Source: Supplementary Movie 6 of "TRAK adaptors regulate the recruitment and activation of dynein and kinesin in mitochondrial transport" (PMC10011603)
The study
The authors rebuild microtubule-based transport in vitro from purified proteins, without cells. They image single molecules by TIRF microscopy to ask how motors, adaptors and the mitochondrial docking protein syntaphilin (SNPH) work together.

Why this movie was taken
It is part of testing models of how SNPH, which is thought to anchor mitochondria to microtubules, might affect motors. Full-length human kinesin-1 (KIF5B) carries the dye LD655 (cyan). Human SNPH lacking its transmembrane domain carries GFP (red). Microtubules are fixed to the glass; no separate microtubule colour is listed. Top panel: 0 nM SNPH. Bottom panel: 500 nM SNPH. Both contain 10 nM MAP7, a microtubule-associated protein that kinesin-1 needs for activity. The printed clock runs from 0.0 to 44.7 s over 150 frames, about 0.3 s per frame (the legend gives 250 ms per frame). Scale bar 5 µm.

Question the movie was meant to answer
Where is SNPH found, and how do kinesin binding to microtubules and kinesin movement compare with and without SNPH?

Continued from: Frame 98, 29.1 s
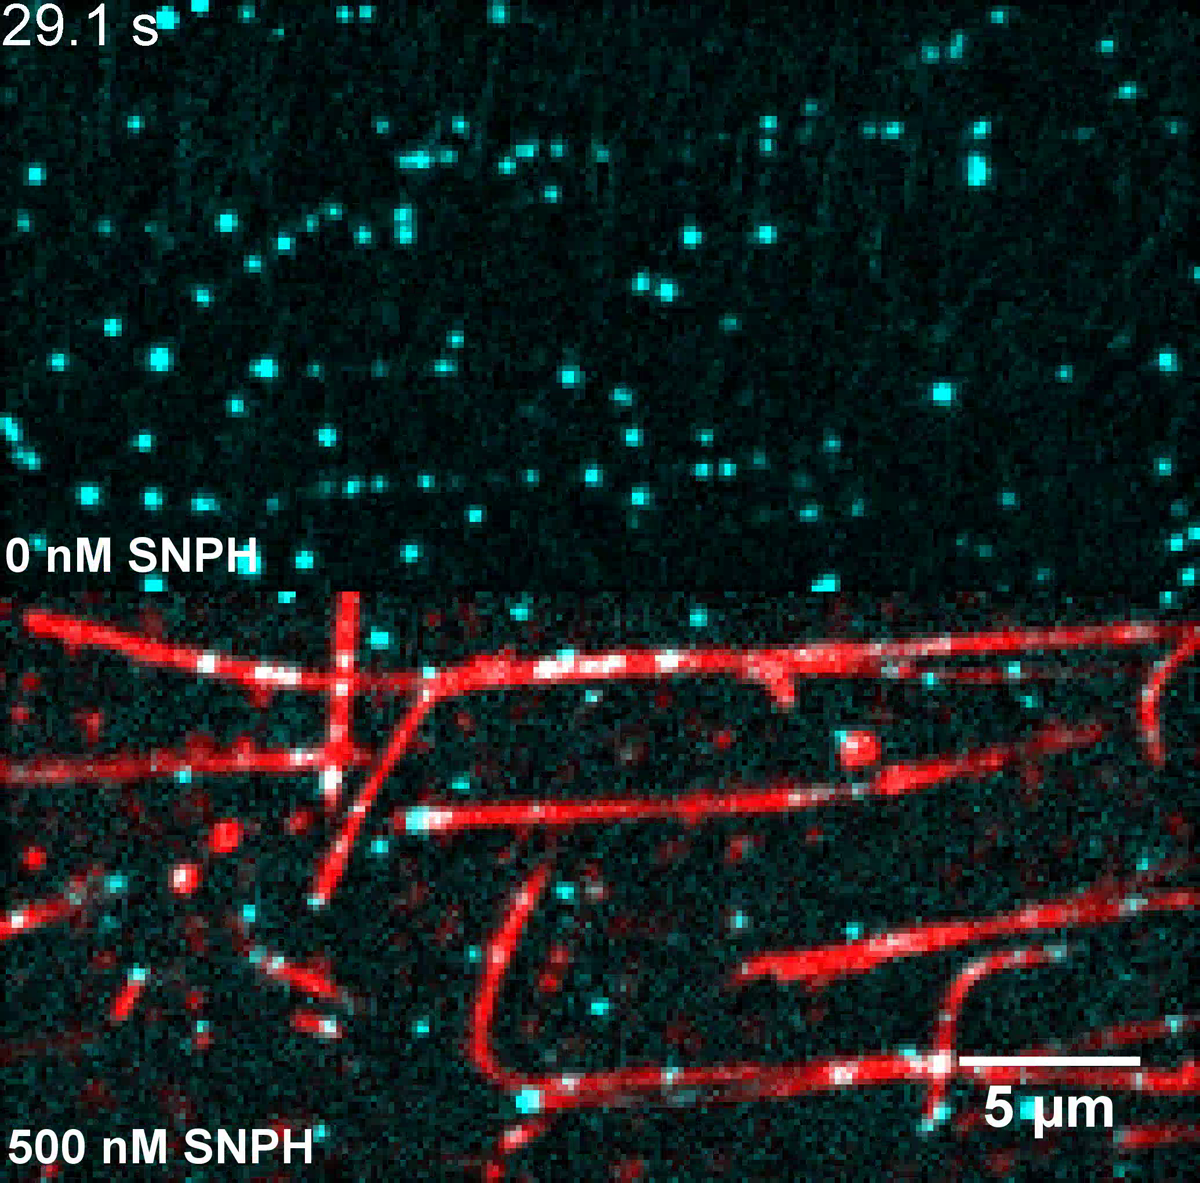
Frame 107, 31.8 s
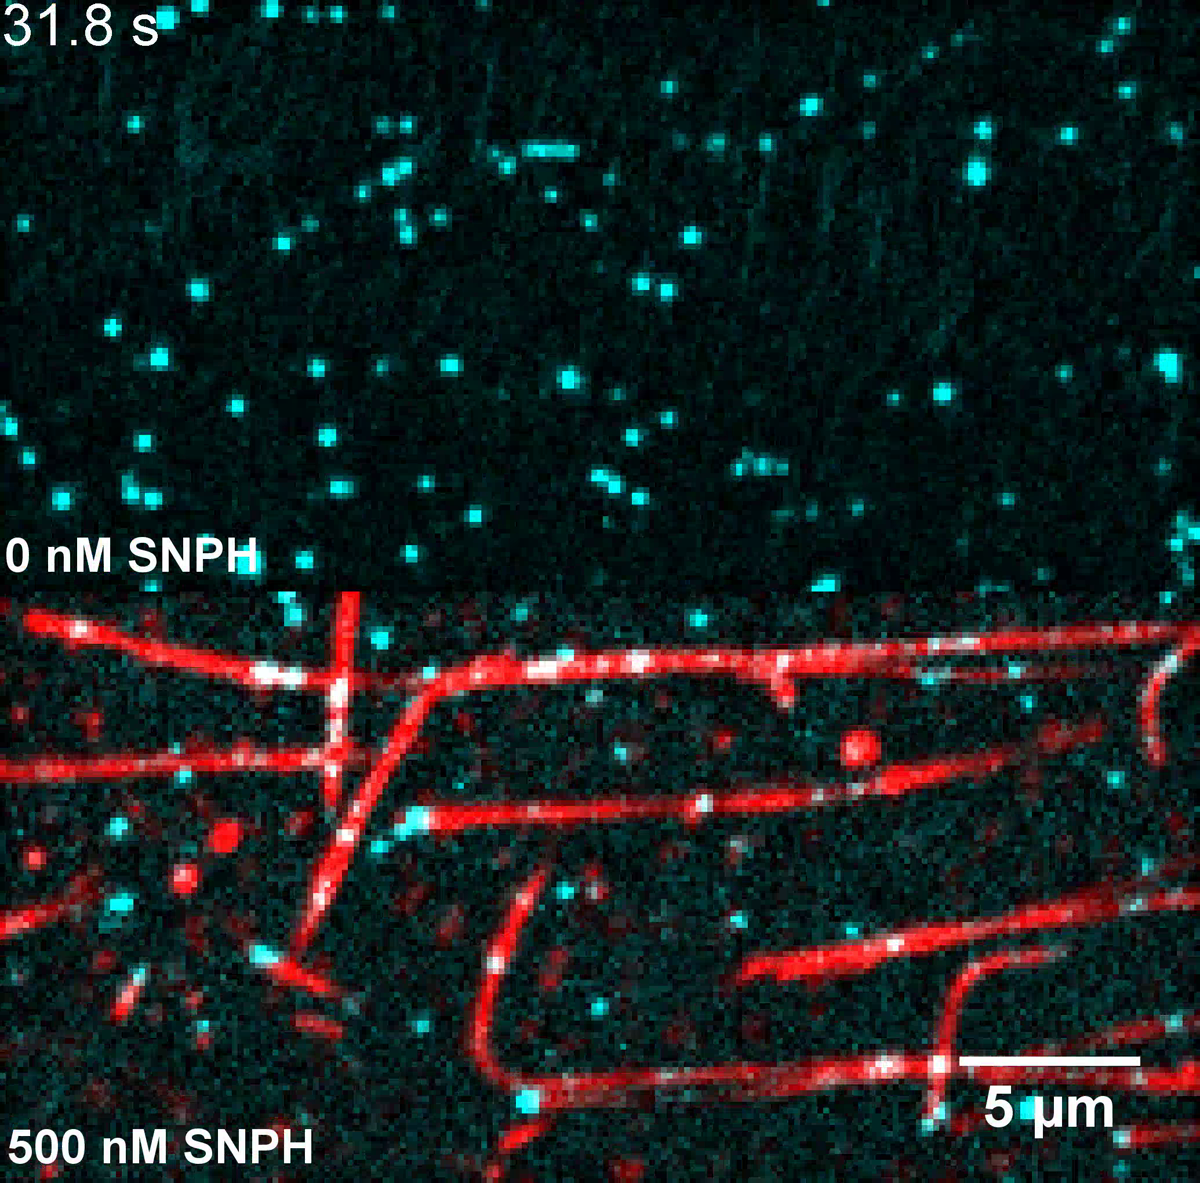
Kinesin-1 forms queues on the SNPH-coated lattice too, as it does on bare tracks. On the upper-left filament, the inward-running motor covers about 1 µm from 29.1 to 30.6 s, near 0.65 µm/s, then slows as it meets the bright kinesin cluster before the vertical filament. A second motor appears near the outer end by 30.0 s and also heads inward, near 0.5 µm/s, as expected from a minus end. On the vertical filament, the slow spot reaches the lower end at 30.6 s and vanishes by 31.2 s while SNPH remains, so it probably detached on arriving at a plus end.

SNPH signal thickens along the bent filament from its bend by 31.2 s and extends nearly 2 µm past the old lower end by 31.8 s. That is too fast for kinesin-driven sliding or microtubule growth; a loose coated microtubule probably settled alongside. New kinesin also brightens along this stretch as it settles, probably carried in with it. At almost the same time, kinesin spreads just beyond the middle filament's visible coat.

Without SNPH, motors continue advancing in spaced files, one on the upper-right row near 0.7 µm/s.

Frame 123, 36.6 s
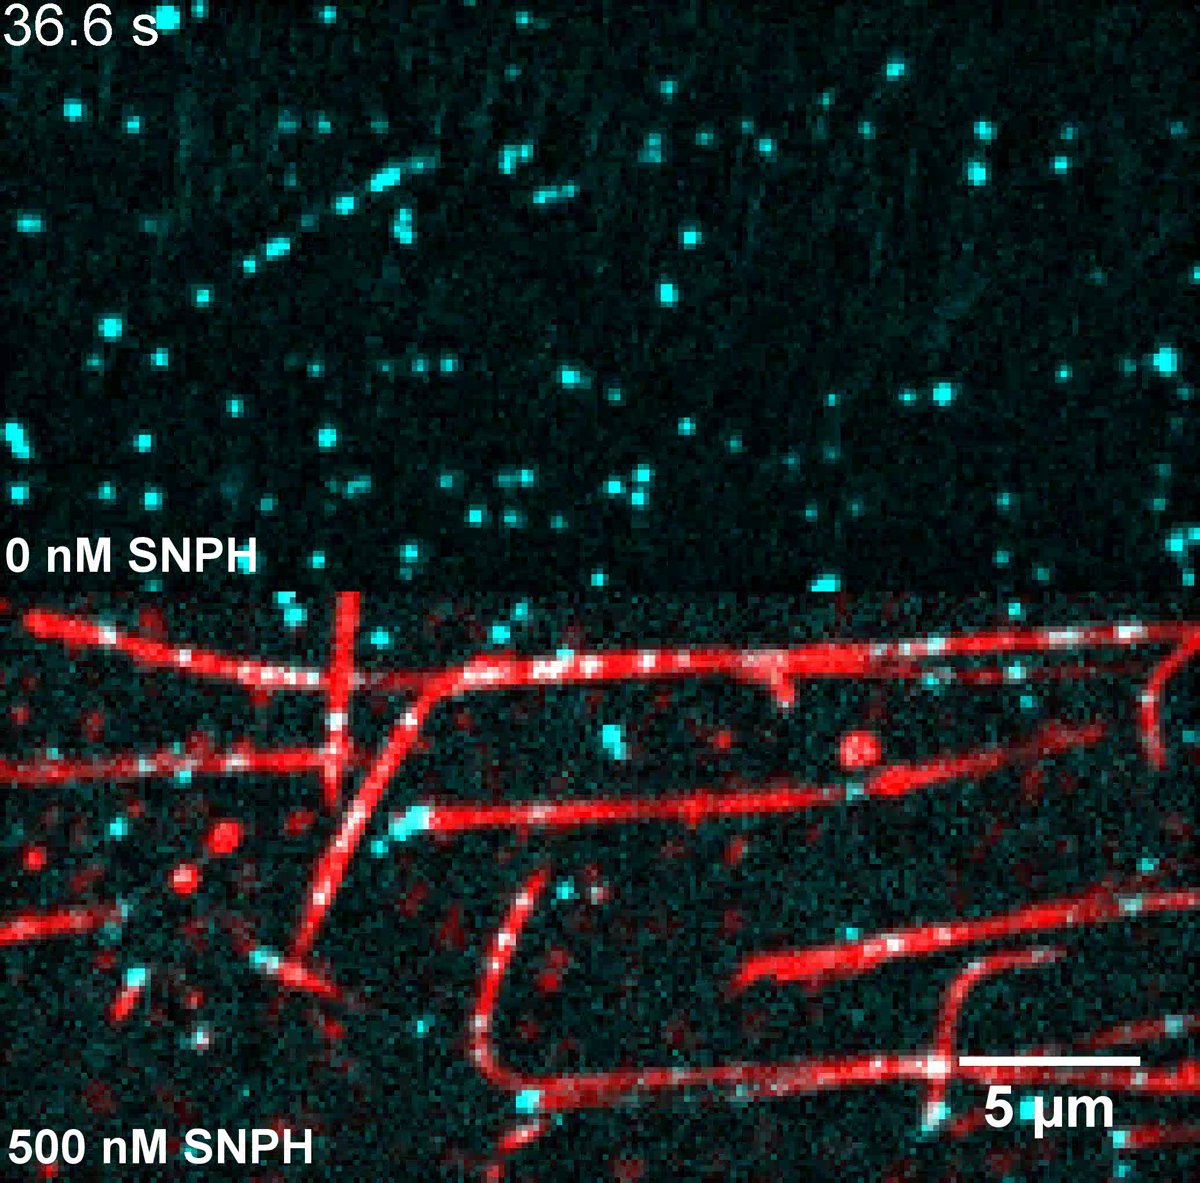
Kinesin-1 crowds build and disperse within seconds on both track types, as expected when motors repeatedly step, pause and catch one another. Without SNPH, the paused leader on the oblique row restarts, covers about 1.1 µm from 32.7 to 33.9 s, near 0.9 µm/s, then stops again at the row's lower end. It stays through 36.6 s while others close in behind, so the spaced file becomes a crowded one. Below the lower-middle row, another motor travels about 2.4 µm from 32.7 to 36.6 s, near 0.6 µm/s, on a track that earlier motors have used, and nears the bright spot where they stopped; its follower manages only about 0.3 µm/s.

With SNPH, the upper-left queue loosens into several puncta reaching toward the vertical filament, so the crowd was not locked in place by the unchanged coat. New kinesin also occupies this filament farther out. The middle filament, equally coated, now carries roughly half the kinesin along its length that it had at first, as expected if motors walk off faster than new ones land, or bleach. Kinesin persists at the L-shaped filament's bend, where a motor walked in earlier. The lower-left microtubule pivots back, again consistent with loose attachment.

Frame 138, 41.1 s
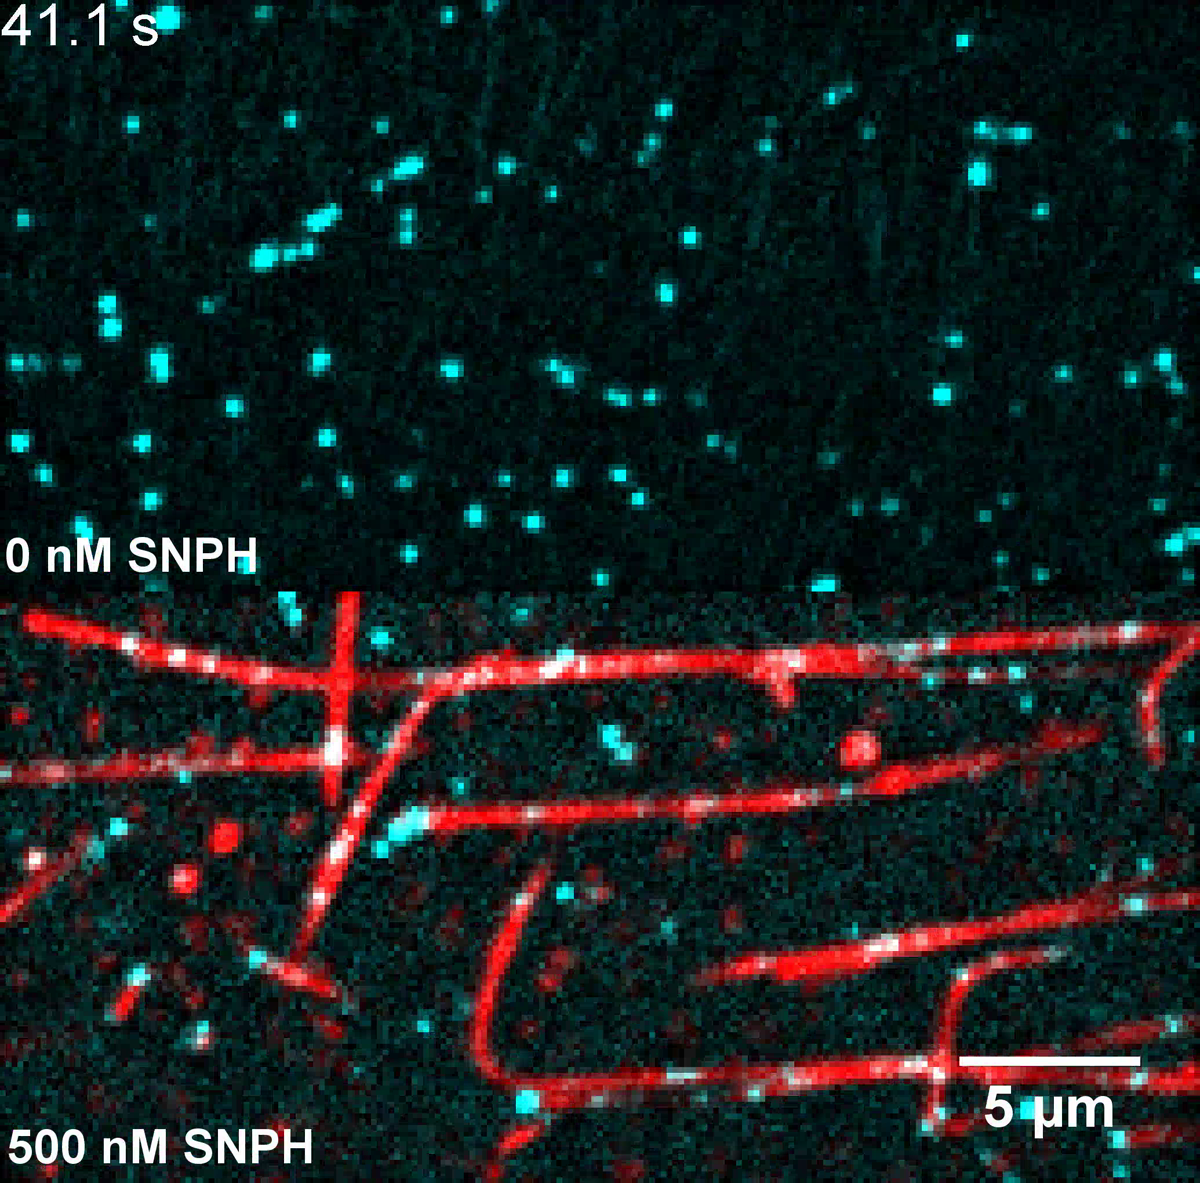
Kinesin-1 queues on the SNPH-coated lattice clear and re-form elsewhere, so motors turn over while the coat stays put. On the upper-left filament, the crowd beside the vertical filament largely clears between 39.0 and 39.6 s, by passing the crossing or detaching. Meanwhile kinesin gathers farther out, brightest at 40.2 s, then separates into puncta spaced inward by 41.1 s. The leading edge of the cluster advances about 1 µm in 0.9 s, if tracked correctly, which is comparable to runs on bare tracks.

On the vertical filament, separate signals merge into one bright spot at the crossing, supporting my guess that crossings slow motors. The lower-left microtubule swings upward toward a kinesin spot that was already fixed there at 36.6 s, so that spot is probably stuck to the glass and not riding on the microtubule. The spot at the L-shaped filament's bend is still present. At least one motor walked into it earlier, so a plus end that holds motors is likelier than purely glass-bound protein.

Without SNPH, the oblique row's spaced motors bunch into a few clusters by 41.1 s, again showing that crowding needs no SNPH.

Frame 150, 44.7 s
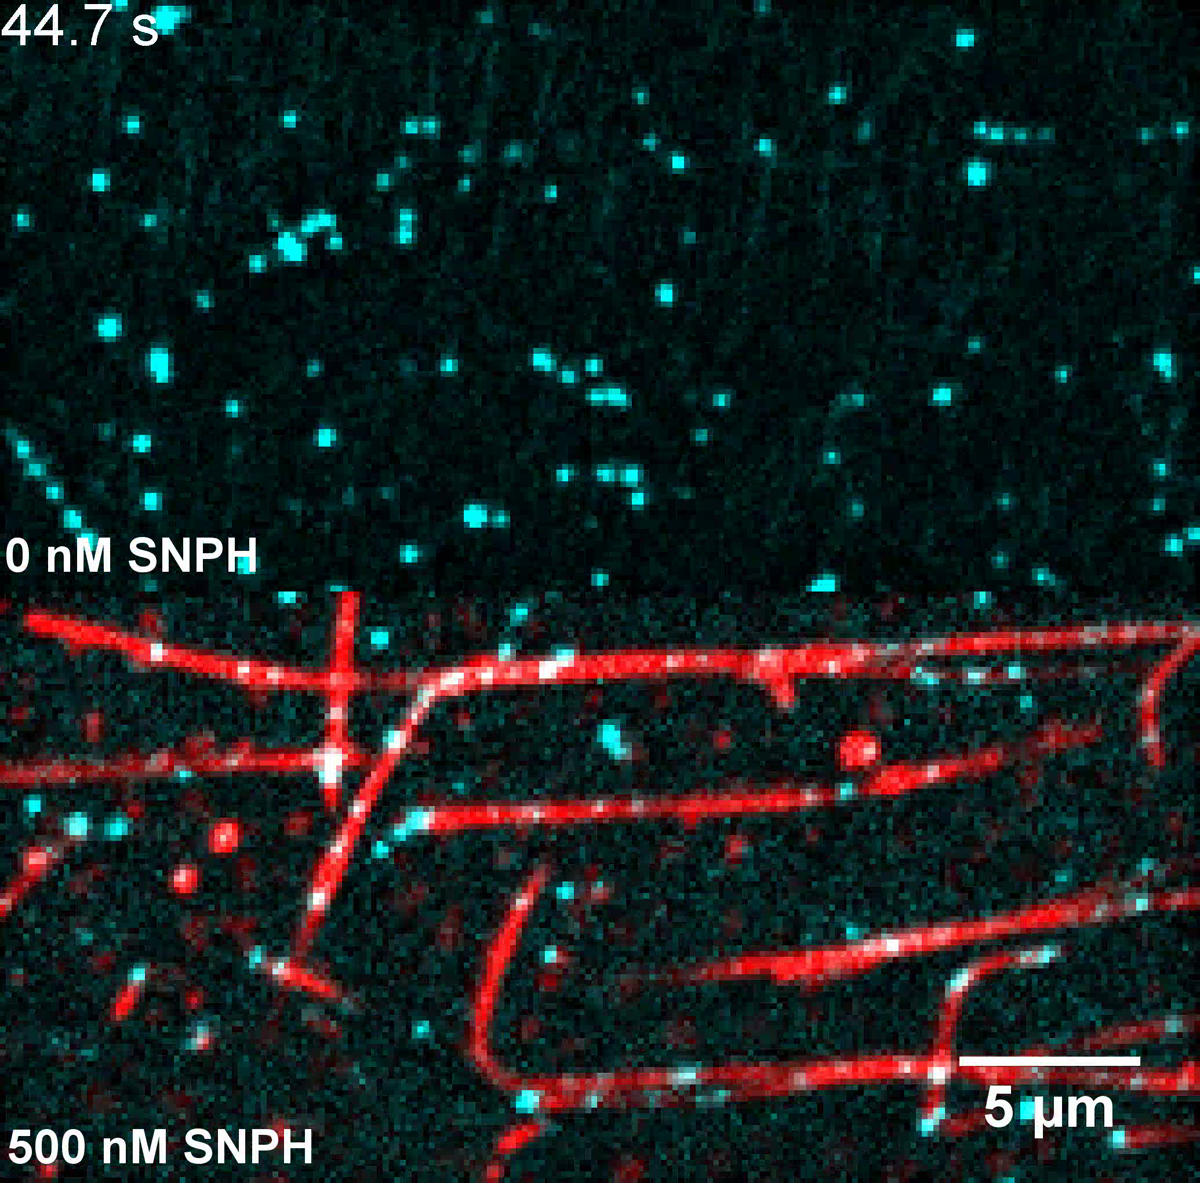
Kinesin-1 is still stepping and queuing on both tracks as the movie ends. Without SNPH, a motor below the lower-middle row covers about 1.6 µm at about 0.6 µm/s, then merges by 43.5 s with a bright spot that does not move. Earlier runs on this track ended at the same spot, so it is probably the plus end; a follower approaches at about 0.3 µm/s. On the oblique row, trailing motors crowd behind a nearly stationary leader.

With SNPH, the upper-left filament loses some of its puncta and kinesin again gathers at the bent filament's corner, while the crossing and the middle filament's end stay occupied. The lower-left microtubule's visible coat retreats, but the glass-bound kinesin spot near its former tip stays put.

Overall, SNPH coats microtubules persistently and kinesin-1 still lands and walks there, so it is not a complete block. It is a partial one: over the whole movie, directed runs average about 0.4 µm/s with SNPH against nearly 0.6 µm/s without, and new runs start roughly half as often per length of track. SNPH on the lattice can therefore hinder the motor directly, probably as an obstacle or by covering binding sites; tethering of mitochondria is a separate question this assay cannot test.

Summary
Full-length kinesin-1 walks along fixed microtubules by hydrolysing ATP; from other work, MAP7 raises how often it lands and how far it runs [PMC6446838]. Without SNPH, motors land, step, pause and leave from the first seconds. Directed runs average nearly 0.6 µm/s, the fastest near 1 µm/s. Motors that pause gather others behind them, and these crowds spread again (26-29 s) and re-form (41-44.7 s). Some rows carry motors both ways, so antiparallel microtubules probably overlap there.

With 500 nM SNPH, a nearly continuous coat lines the microtubules from 0.0 to 44.7 s, and kinesin still uses it, but less and more slowly. Directed runs average about 0.4 µm/s, and new ones start roughly half as often per length of track. Behaviour varies: one motor walks about 15 µm along the L-shaped filament at 0.5 µm/s in 30 s; another creeps down the vertical filament at 0.2-0.25 µm/s from 14 to 25 s; one on the upper-left filament runs inward from 20.4 s, stops from 22.8 to 24.9 s, then resumes at 0.5-0.6 µm/s. Abrupt coat changes come mostly from loose microtubules moving in the TIRF field. Some kinesin stays fixed in both panels, probably as inactive or glass-bound motors. SNPH therefore hinders kinesin without fully blocking it.

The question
SNPH lies along the microtubules, with additional spots between them. Kinesin binds and moves on that coat, but both are reduced. Runs longer than 0.8 µm averaged 0.58 µm/s without SNPH (118 runs) and 0.38 µm/s with it (43 runs). New runs began at about 0.9 and 0.4 per µm of track per minute, respectively. The difference in both kept its direction over a wide range of detection and linking settings, although the speed difference became marginal when only the brightest spots were used. Limits: one field per condition, bare-track length inferred from where motors walk, and crowding that splits runs, so the absolute values and run length are rough. In the paper's companion gliding movie, microtubules driven by surface kinesin also move away from their starting positions less with SNPH. Together this favours direct, partial inhibition of the motor, perhaps by obstruction: kinesin-1 is strongly impeded on crowded microtubules in other work [PMC7305210]. It does not rule out tethering as well, because no mitochondria are present.

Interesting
1. Most off-filament SNPH spots fade between 0.0 and 44.7 s, while the filament coat persists. The coat may exchange with SNPH in solution, replacing bleached or lost molecules. Confidence is low: the coat's signal is partly saturated in the display, which would hide bleaching, and weak spots may simply detach. FRAP and sparse single-molecule SNPH labelling would measure exchange.

2. A loose SNPH-coated segment apparently settles along the bent filament near 31.2 s, with new kinesin brightening along it, and the extended coat remains at 44.7 s. SNPH might crosslink microtubules, which would suit a tether. Confidence is low; chance sticking to glass could look the same. Mixing differently labelled microtubules with and without SNPH would test bundling.

3. Coated tracks differ: motors on the upper-left filament run at 0.5-0.7 µm/s, while some on the middle and vertical filaments creep at 0.15-0.35 µm/s. Local coat density, bundling or crossings may set how much SNPH slows a motor. Confidence is moderate for the difference, low for its cause. Polarity-marked, labelled microtubules and unsaturated SNPH images would relate speed to geometry and coat density.

